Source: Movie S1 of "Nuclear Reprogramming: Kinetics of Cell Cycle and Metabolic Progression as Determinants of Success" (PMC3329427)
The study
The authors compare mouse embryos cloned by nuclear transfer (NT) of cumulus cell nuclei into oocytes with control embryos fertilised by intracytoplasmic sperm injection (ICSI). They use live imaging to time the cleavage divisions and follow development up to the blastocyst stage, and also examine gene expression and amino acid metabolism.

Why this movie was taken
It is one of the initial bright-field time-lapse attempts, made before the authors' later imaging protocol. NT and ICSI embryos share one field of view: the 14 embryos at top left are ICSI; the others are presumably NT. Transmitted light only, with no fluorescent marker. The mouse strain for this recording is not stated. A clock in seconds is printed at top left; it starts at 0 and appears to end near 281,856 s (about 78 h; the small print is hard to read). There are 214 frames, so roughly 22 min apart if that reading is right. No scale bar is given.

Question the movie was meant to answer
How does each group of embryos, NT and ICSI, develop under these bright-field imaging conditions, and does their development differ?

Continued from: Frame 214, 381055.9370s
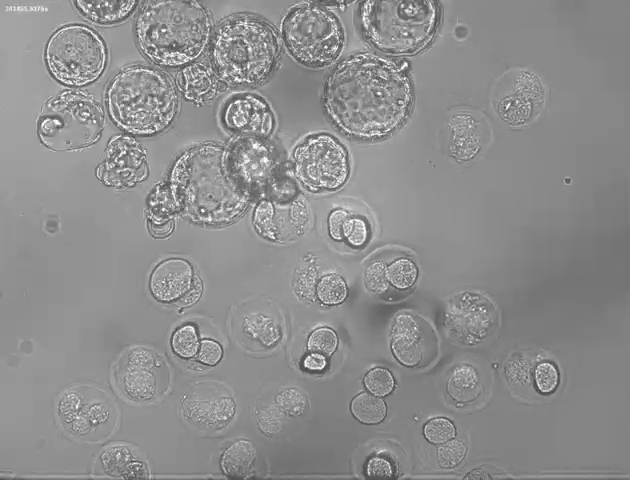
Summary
A mouse embryo first divides on stores from the oocyte, then depends on its own transcription. The printed clock advances about 1,800 s per frame and ends near 383,500 s (106.5 h). ICSI embryos made two blastomeres at 5.5–9 h and presumed NT embryos at 7–9 h, both nearly in step. All ICSI embryos fully in view began dividing again at 23.5–31.5 h; most cleaved further and compacted by 46 h, and were morulae by 58 h. Cavities appeared from about 60 h and were widespread by 75 h, as expected when trophectoderm pumps ions inward and water follows. From then on several blastocysts leaked, collapsed and refilled, and some herniated through the zona. At least 11 of 14 ICSI embryos cavitated, and one more probably did so late. One stalled at about four cells, and one compacted late, then broke down and stopped moving by about 90 h. Both strongly refractile ICSI embryos developed; they lay at another focal height.

Nearly all presumed NT embryos stayed at two cells. One died before cleaving, one cell at the lower edge never cleaved, and one embryo gained a third cell at 22 h. Many kept intact membranes and changed shape for days, then fragmented or lysed, mostly after 90 h. Failed genome activation is a plausible cause of the arrest, but transcription was not visible.

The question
The movie answers the question partly. It shows clearly that development differed: most ICSI embryos formed blastocysts, while no presumed NT embryo formed a convincing cavity and only one clearly reached three cells. Frame 39 (19 h) shows the groups still similar at two cells. Frame 66 (32.5 h) shows the split, which began when ICSI embryos divided from 23.5 h. Frame 151 (75 h) contrasts ICSI cavities with NT arrest, and frame 214 (106.5 h) shows widespread NT lysis.

The movie does not show why. Sharing a dish rules out illumination or medium alone as an explanation for the difference, but NT embryos may be more sensitive to either. In the paper's later recording of NT embryos (Movie S3), most pass the two-cell stage and two of six form blastocysts, so the near-complete arrest here is not inevitable in clones; the recording conditions or this batch probably contributed. There are no unimaged controls, NT identity is presumed from position, and this is one dish.

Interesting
1. Some arrested NT pairs flattened together, then separated again. A compaction timer may run without cleavage, though deterioration could also alter adhesion. The reversible flattening is fairly certain; the timer is a guess. Imaging E-cadherin, myosin and apical polarity proteins, with and without E-cadherin blocking, would test it.

2. ICSI tissue squeezed outside the zona inflated, collapsed and refilled, so it probably contains working trophectoderm. The injection hole may be the exit. I am fairly confident about the fluid transport, less so about the hole. CDX2 staining, ouabain, a dextran leak assay and marked holes in IVF zonae would test both.

3. Arrested NT sisters often lysed hours apart, so each cell may reach its own energy or membrane limit after long survival. The separate timing is clear; the cause is unknown. Propidium iodide, caspase and ATP reporters would help. EU labelling, with Kdm4d mRNA to remove H3K9me3 (which helps NT embryos past two-cell arrest in other work, PMC10412629) and dark controls, would test the earlier arrest.

